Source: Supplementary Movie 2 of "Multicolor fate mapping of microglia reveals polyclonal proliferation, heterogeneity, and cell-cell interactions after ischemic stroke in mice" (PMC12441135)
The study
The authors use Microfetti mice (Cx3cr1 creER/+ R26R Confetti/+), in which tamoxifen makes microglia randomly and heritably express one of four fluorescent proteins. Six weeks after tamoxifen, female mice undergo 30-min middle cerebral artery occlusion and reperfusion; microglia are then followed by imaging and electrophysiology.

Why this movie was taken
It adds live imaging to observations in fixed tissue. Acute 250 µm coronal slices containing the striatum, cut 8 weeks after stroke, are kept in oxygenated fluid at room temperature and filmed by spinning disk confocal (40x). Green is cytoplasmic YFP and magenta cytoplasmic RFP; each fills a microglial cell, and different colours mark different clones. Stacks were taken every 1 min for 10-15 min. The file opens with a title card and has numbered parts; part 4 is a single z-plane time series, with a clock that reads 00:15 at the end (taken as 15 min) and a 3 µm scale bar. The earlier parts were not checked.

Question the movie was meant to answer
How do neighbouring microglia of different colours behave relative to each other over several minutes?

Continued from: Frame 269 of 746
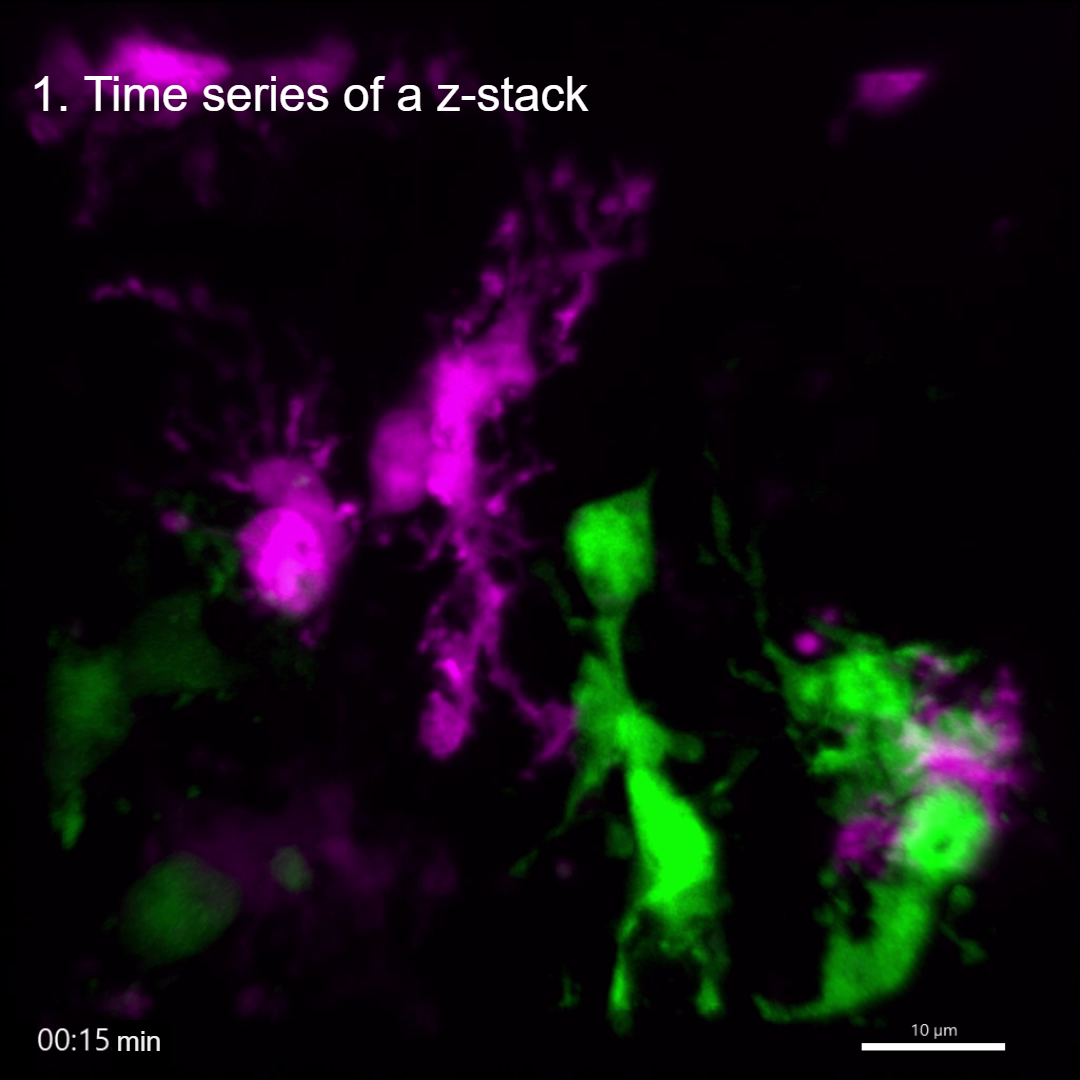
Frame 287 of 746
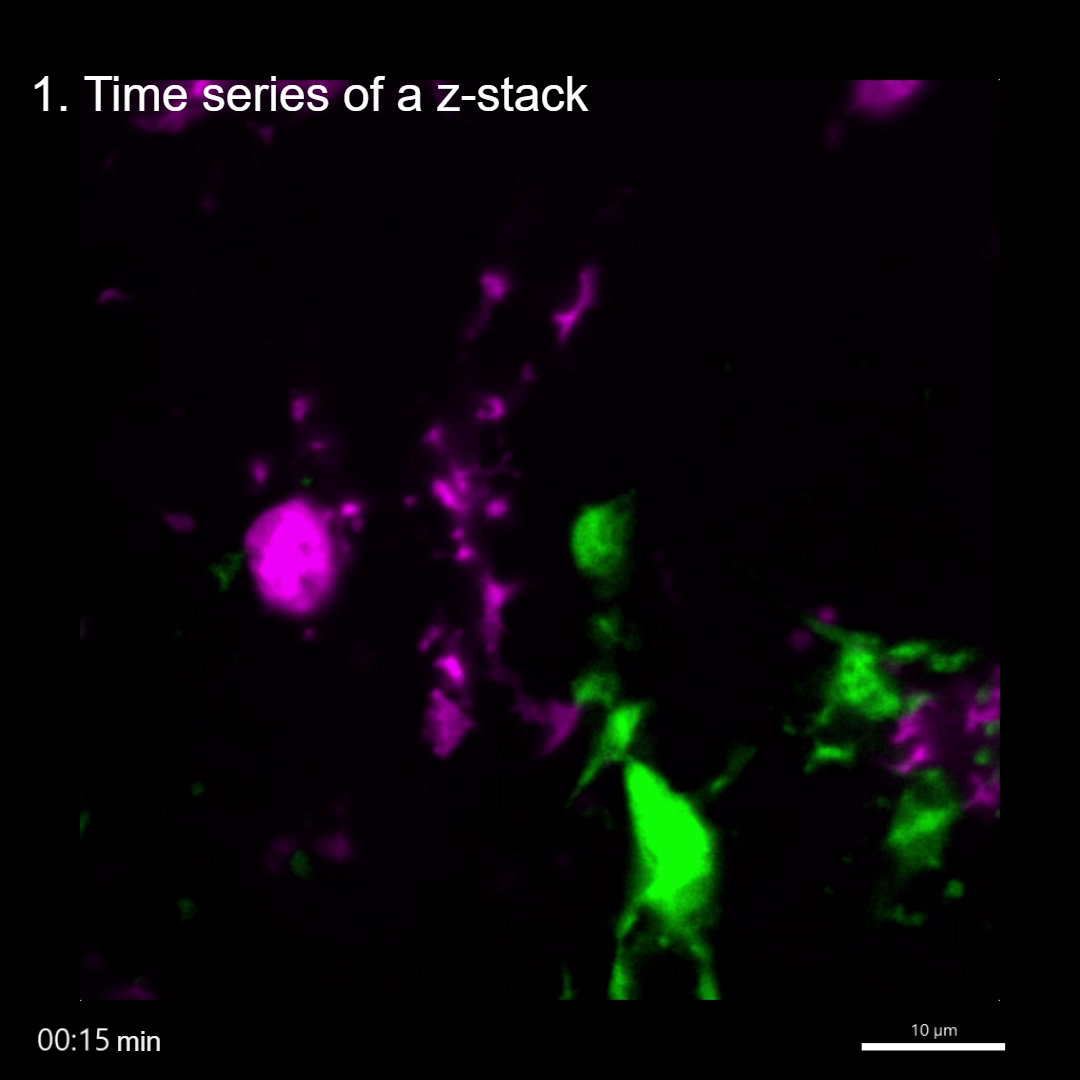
The microglia have not retracted their arbors: the clock is held at 15 min, and the sudden loss of somata and processes is a switch from the whole stack to what looks like a thin optical section, so no cell behaviour can be read from it.

The section does show which neighbours share a depth. The thicker RFP branch still abuts the YFP process here, with no clear gap, which strengthens the case for a real lasting apposition. In the mixed cluster, RFP strands sit between YFP pieces with almost no overlap, so much of the earlier overlap was probably cells stacked in depth, and the cells look interleaved rather than filled with each other's cytoplasm; ingestion at other depths is not excluded.

The central RFP soma is missing while its fine branches remain as cut profiles, so it lies above or below the sampled YFP soma. Those branches share a plane with that soma but stay a few micrometres away, consistent with the earlier withdrawal.

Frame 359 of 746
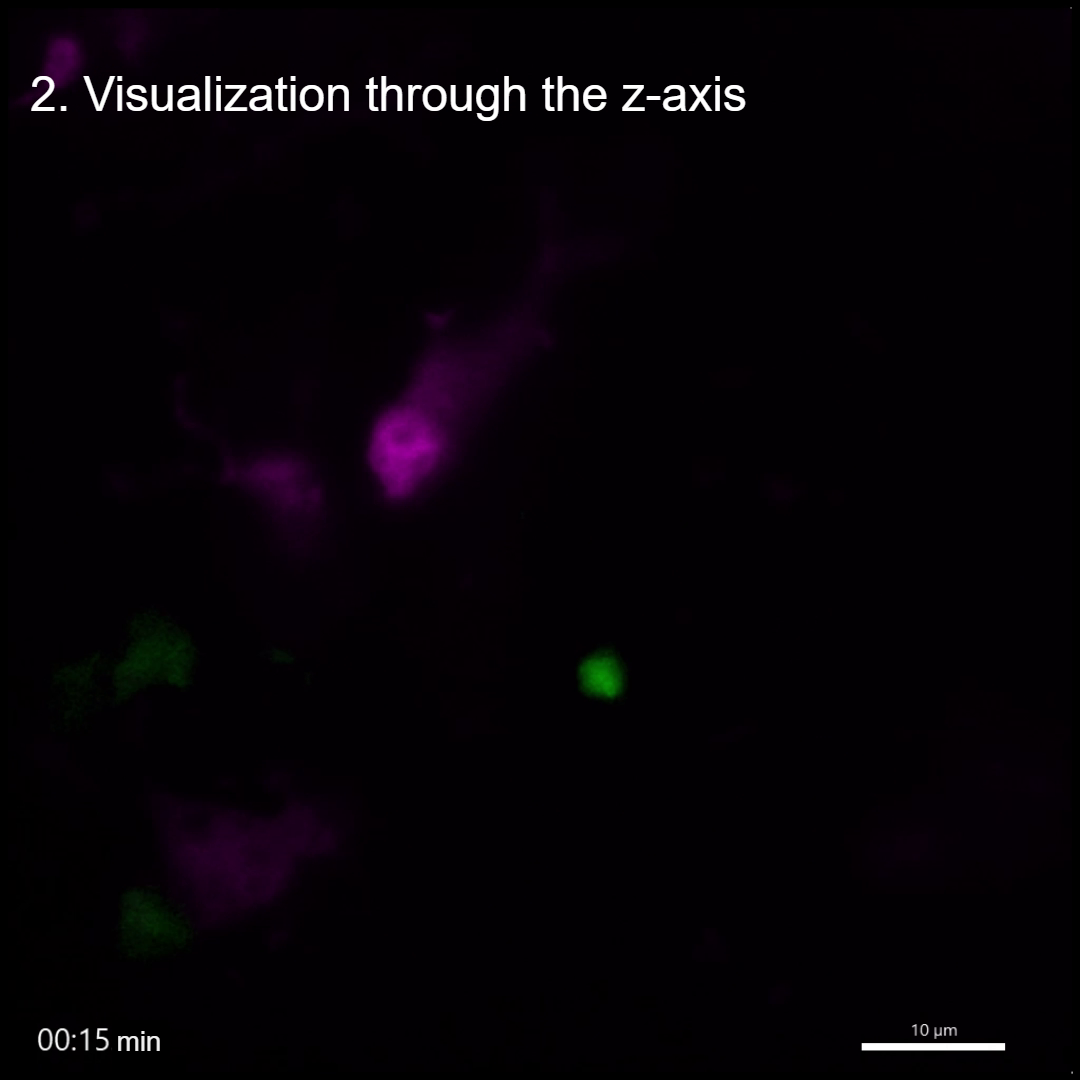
The microglia are not moving here: the clock stays at 15 min while the view steps through depth, so cells that appear and vanish are being sectioned. In the emptiest plane shown, only parts of the cells remain: one RFP lobe still in focus and faint profiles of others.

The central RFP soma lies mostly at a different level from the sampled YFP soma, but their depths overlap. In the shared planes its fine branches fill the gap between them, placing that soma within easy reach of probing. The RFP body is an intensely labelled elongated part with a dimmer lobe beside it, so it may be two abutting sister cells. A narrow YFP bridge joins the sampled soma to the bright YFP cell below, either a process contact or cytoplasm they share. The faint YFP process seen beside the sampled soma in the stack turns up here in planes where that soma is nearly gone, so most of it runs at a different depth from the RFP tips that probe the soma.

In the mixed cluster, RFP material is wedged between YFP somata through several planes, so the near absence of overlap in the first section held only for that plane; pale mixing at these borders could be axial blur or fine interdigitation. Round dark holes in the YFP cells, nuclei or vacuoles, contain no clear RFP, so ingestion remains unsupported.

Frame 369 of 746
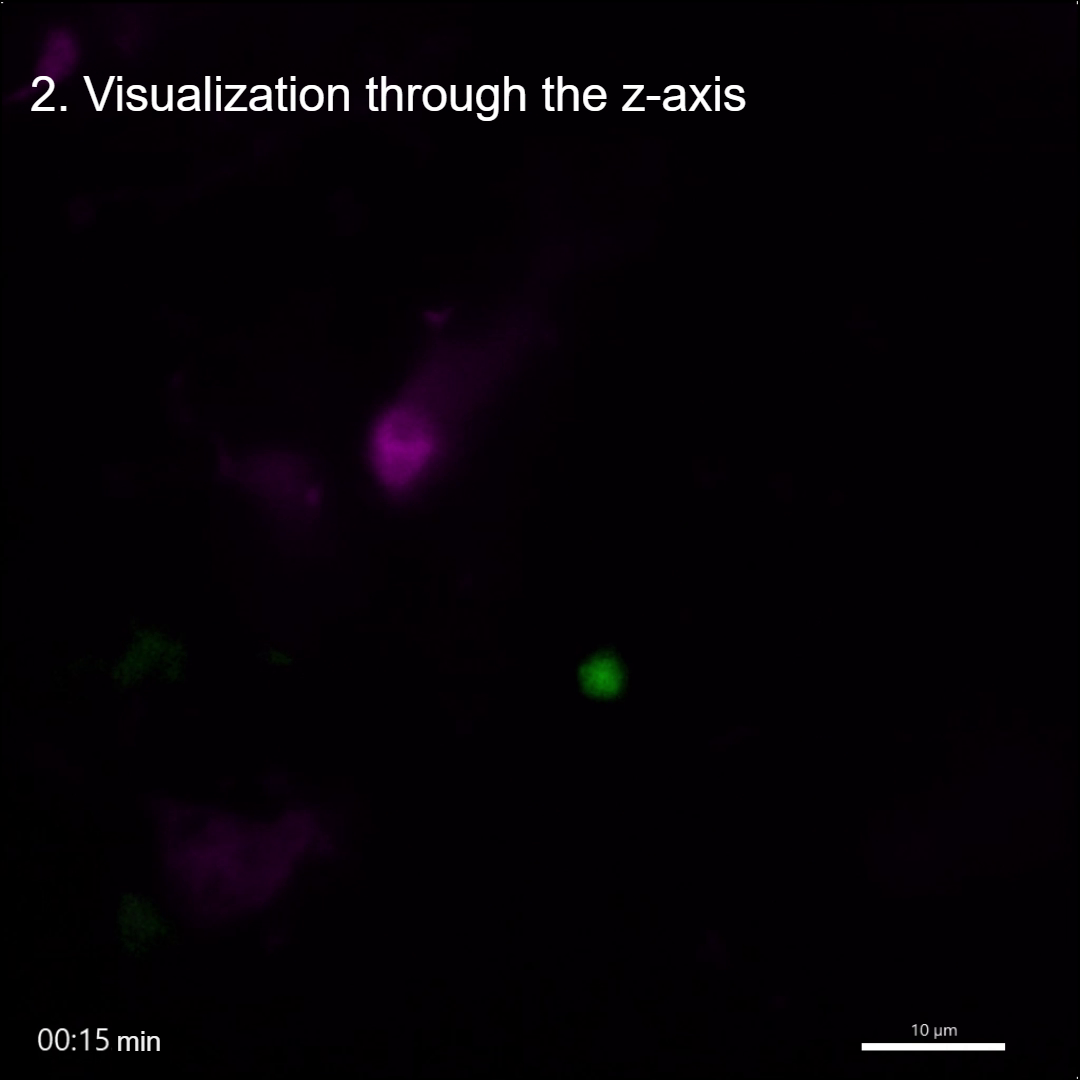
The microglia have still not moved: the clock remains at 15 min and the view steps one level further in depth, so the fading cells are passing out of the section rather than retracting or losing label.

The central RFP cell's dimmer side lobe stays in focus, with a darker inclusion about 2 µm across, while the main body is now only a blur. The two parts therefore peak at different depths, but one tilted soma would look the same as two sister cells. The inclusion is probably a vacuole or the edge of a nucleus, and it contains no visible YFP.

The weakly labelled YFP somata beyond the RFP cells shrink to faint profiles, whereas one YFP profile near the sampled cell keeps its roughly 3 µm width. This could be a process or a narrow part of a soma running through depth. No RFP process reaches it here, so the mapped contacts lie in other planes.

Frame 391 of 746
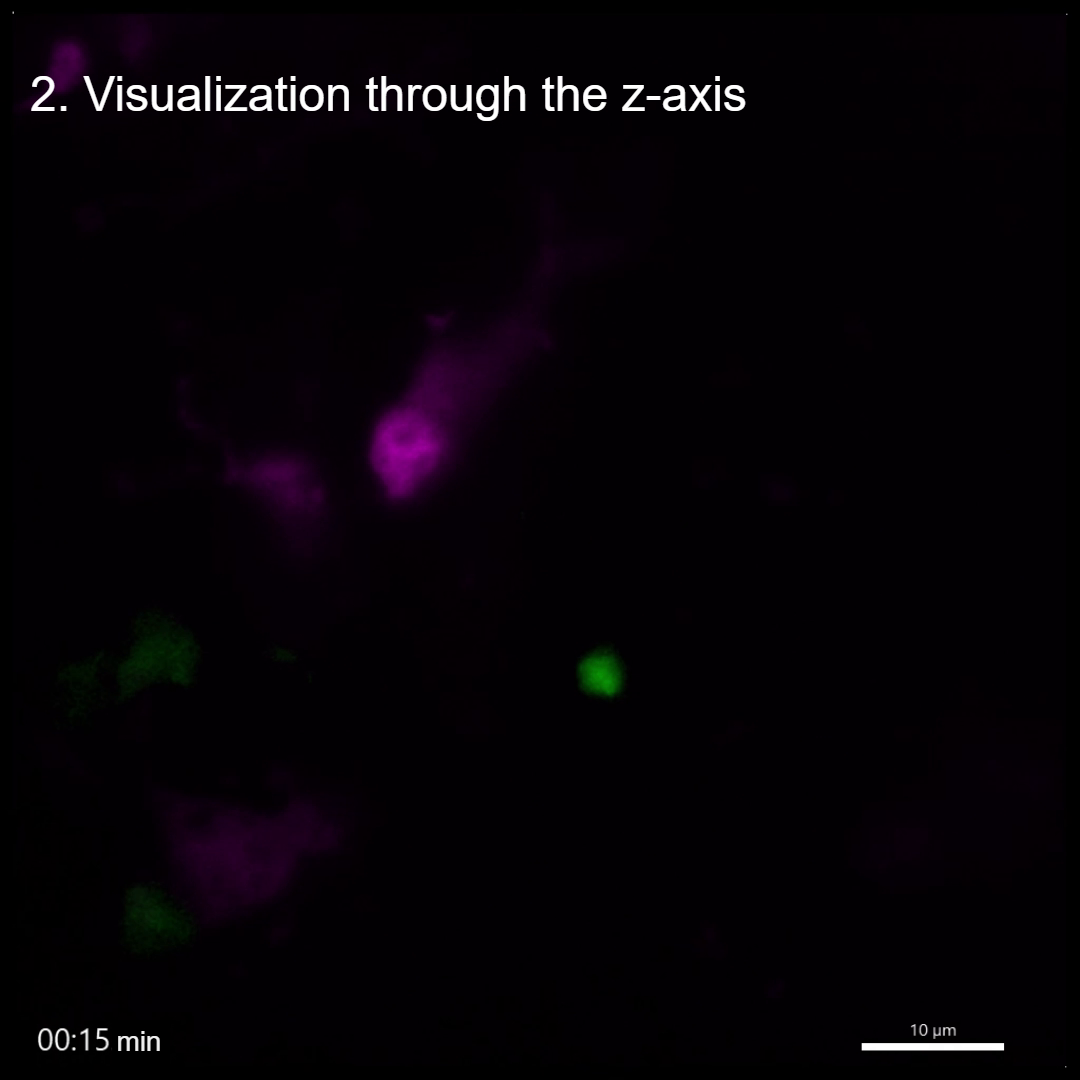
The microglia are still not moving: the clock stays at 15 min and the section holds one plane before a single step in depth. The weakly labelled YFP somata re-expand rather than shrink further, so the scan has probably turned back toward the cell bodies.

In this plane the central RFP cell's side lobe is a ring around a small darker spot. A compartment enclosed by cytoplasm fits a vacuole or phagosome, or the tip of a nucleus, and it again holds no visible YFP. The lobe grades into the dim main body, which leads into a forked process, but that body is out of focus here and axial blur could bridge two sisters, so this plane cannot tell one cell from two.

A second RFP cell beside it shows a fine process, while below, a YFP profile borders a broad RFP soma with little or no gap. Close apposition between lineages therefore extends beyond the marked process-soma site, though one plane cannot show whether it lasts.

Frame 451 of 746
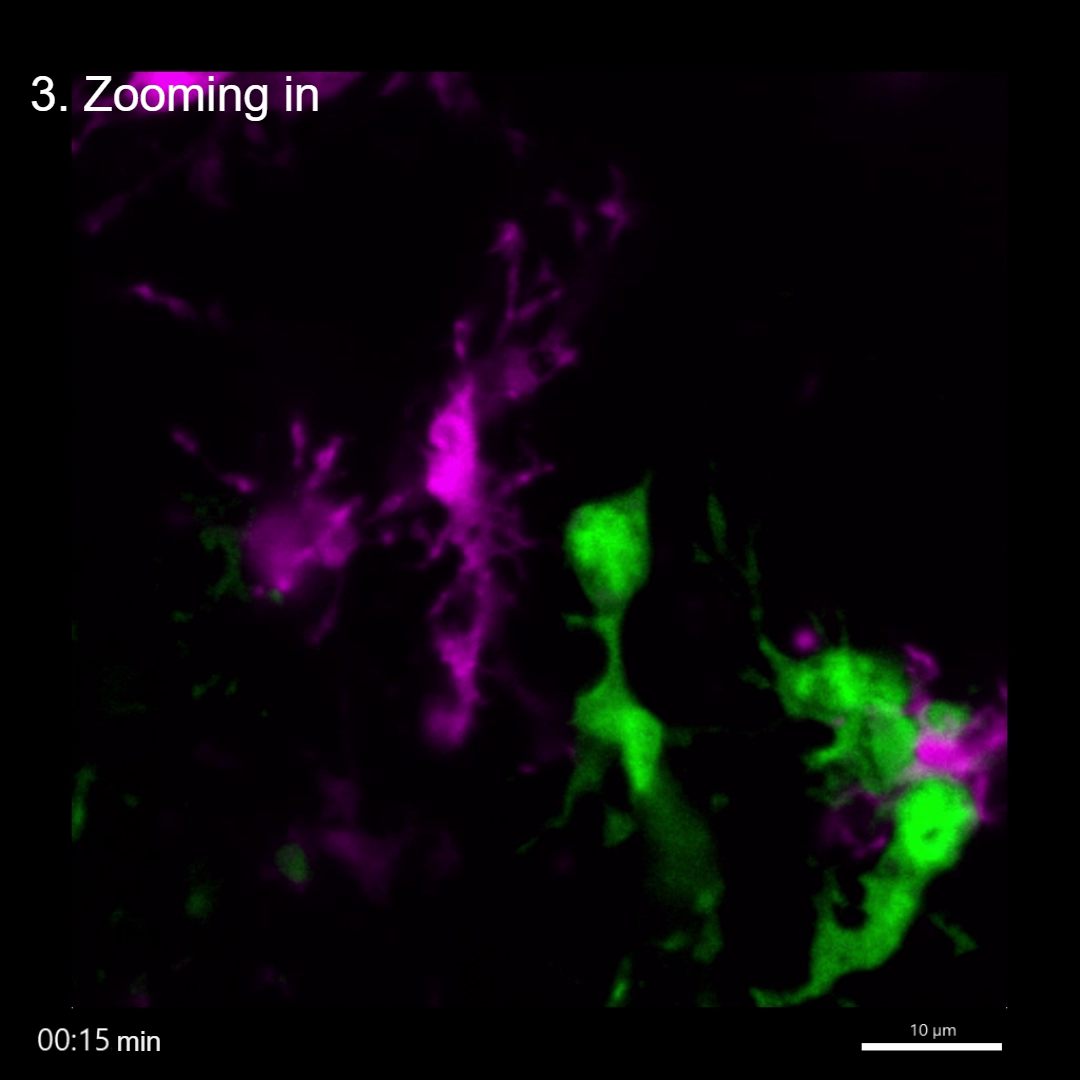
The microglia are still held at 15 min. The section is moving back into the cell bodies, so the filling-out of somata and branches is depth, not growth.

The roughly 3 µm YFP profile broadens into the upper part of the lower YFP cell, and a narrow bridge then joins it to the sampled soma. It was therefore part of that cell or its bridge. The two may be sisters still joined or in contact, or one cell with two swellings.

The central RFP cell's side lobe lies against the main body through several sharp planes, yet it keeps a lower RFP level, a notch between them and its own dim centre. That leans slightly toward two pressed sister cells, although one soma with unequal parts is not excluded. Deeper, the main body, a downward tuft of branches and the sampled YFP soma share a plane, with the nearest tips about 2-2.5 µm short: within probing reach, but not touching here.

In the mixed cluster, an RFP ring around a dark centre appears before the neighbouring YFP bodies sharpen, and RFP then wedges between them. The ring probably marks a nucleus or vacuole, and it holds no clear YFP, so interleaving still fits better than ingestion.

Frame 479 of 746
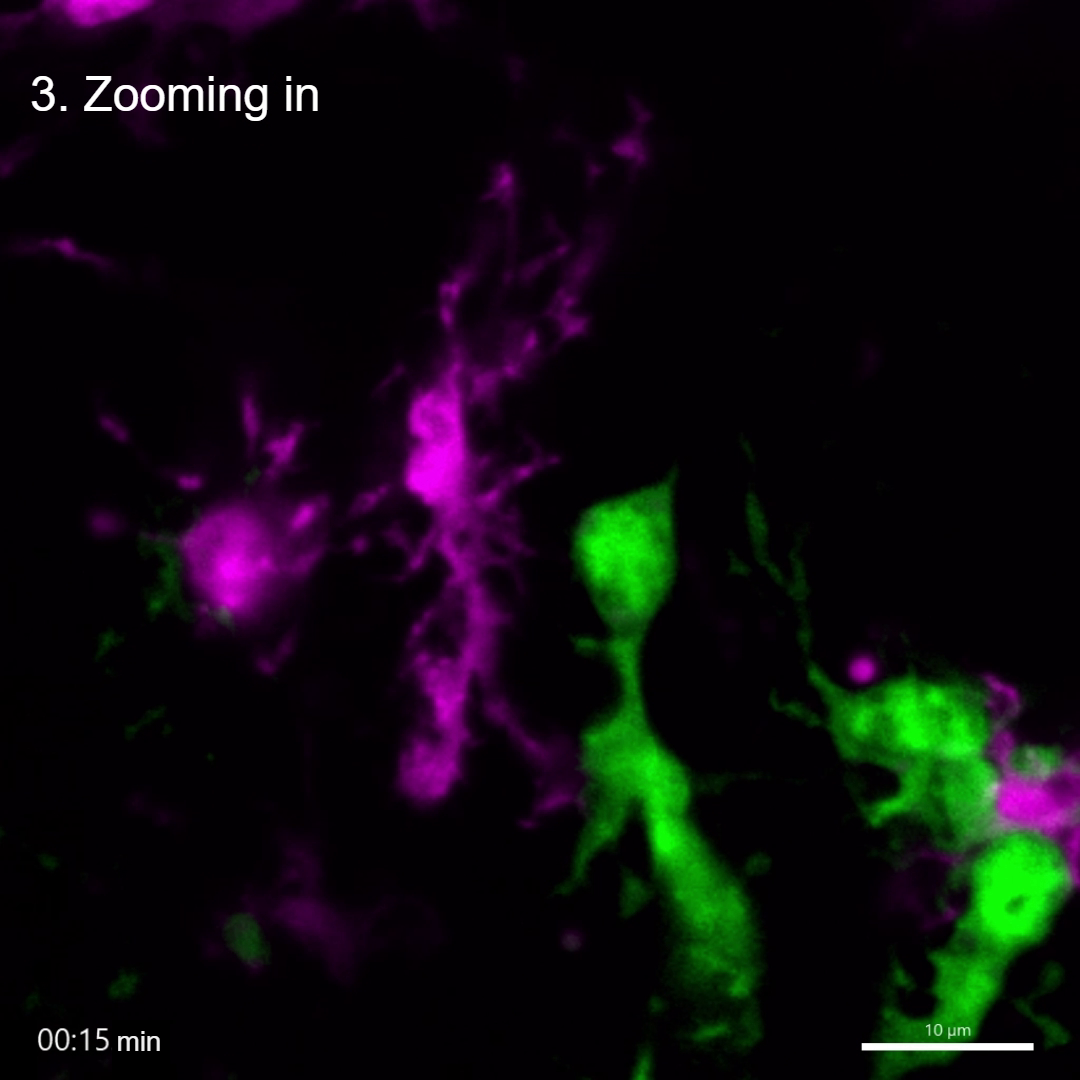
The microglia are still held at 15 min. The section moves one level in depth and then stays there while the view magnifies, so the larger cells are not swelling.

This level shows where the lasting apposition probably comes from. The central RFP cell's descending arbor sends a branch sideways that ends at or within about a micrometre of the lower YFP cell's flank, near where its thick trunk begins. One RFP microglia may therefore hold that contact while its finer tips, still about 2-2.5 µm short of the sampled YFP soma, do the transient probing. The lower YFP cell's trunk, dim in the previous plane, now fills in.

A round RFP body about 1.5 µm across sits just outside a YFP soma in the mixed cluster. It could be a process cut end-on, a bulbous tip or a shed fragment; no YFP cup encloses it. RFP still wedges between the YFP bodies, and the dark hole in the lower one contains no visible RFP, so interleaving remains the better reading.

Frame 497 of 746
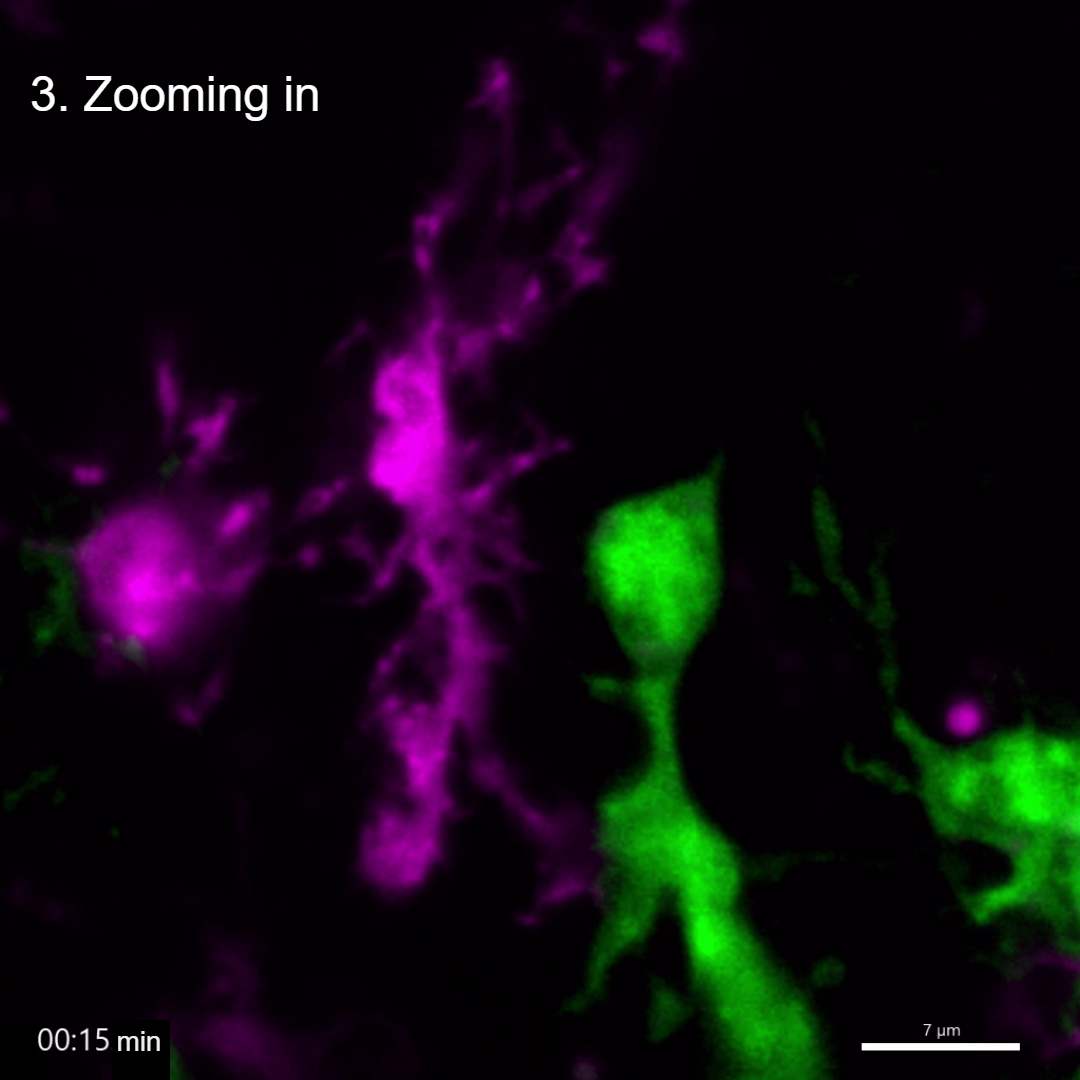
The microglia are still held at 15 min in one plane. Only the magnification rises, so the larger somata and the mixed cluster sliding out of view are not growth or migration.

The closer view bears on whether the sampled YFP soma and the lower YFP cell are one cell. Their bridge is only about 1-1.5 µm wide, and YFP dips abruptly where it meets the soma's base. That leans toward two cells, with a stalk of one pressed against the other, though a neck leaving the plane would look the same. The slight greyness at the dip could be a trace of RFP, but is too faint to call a contact.

The RFP branch reaches the lower YFP cell's flank with no clear gap, while the finer tips stay about 2-2.5 µm from the sampled soma. The lower YFP cell also holds a very faint process, several micrometres long, pointing toward the YFP cluster; thin processes like this could make contacts that cytoplasmic label barely shows.

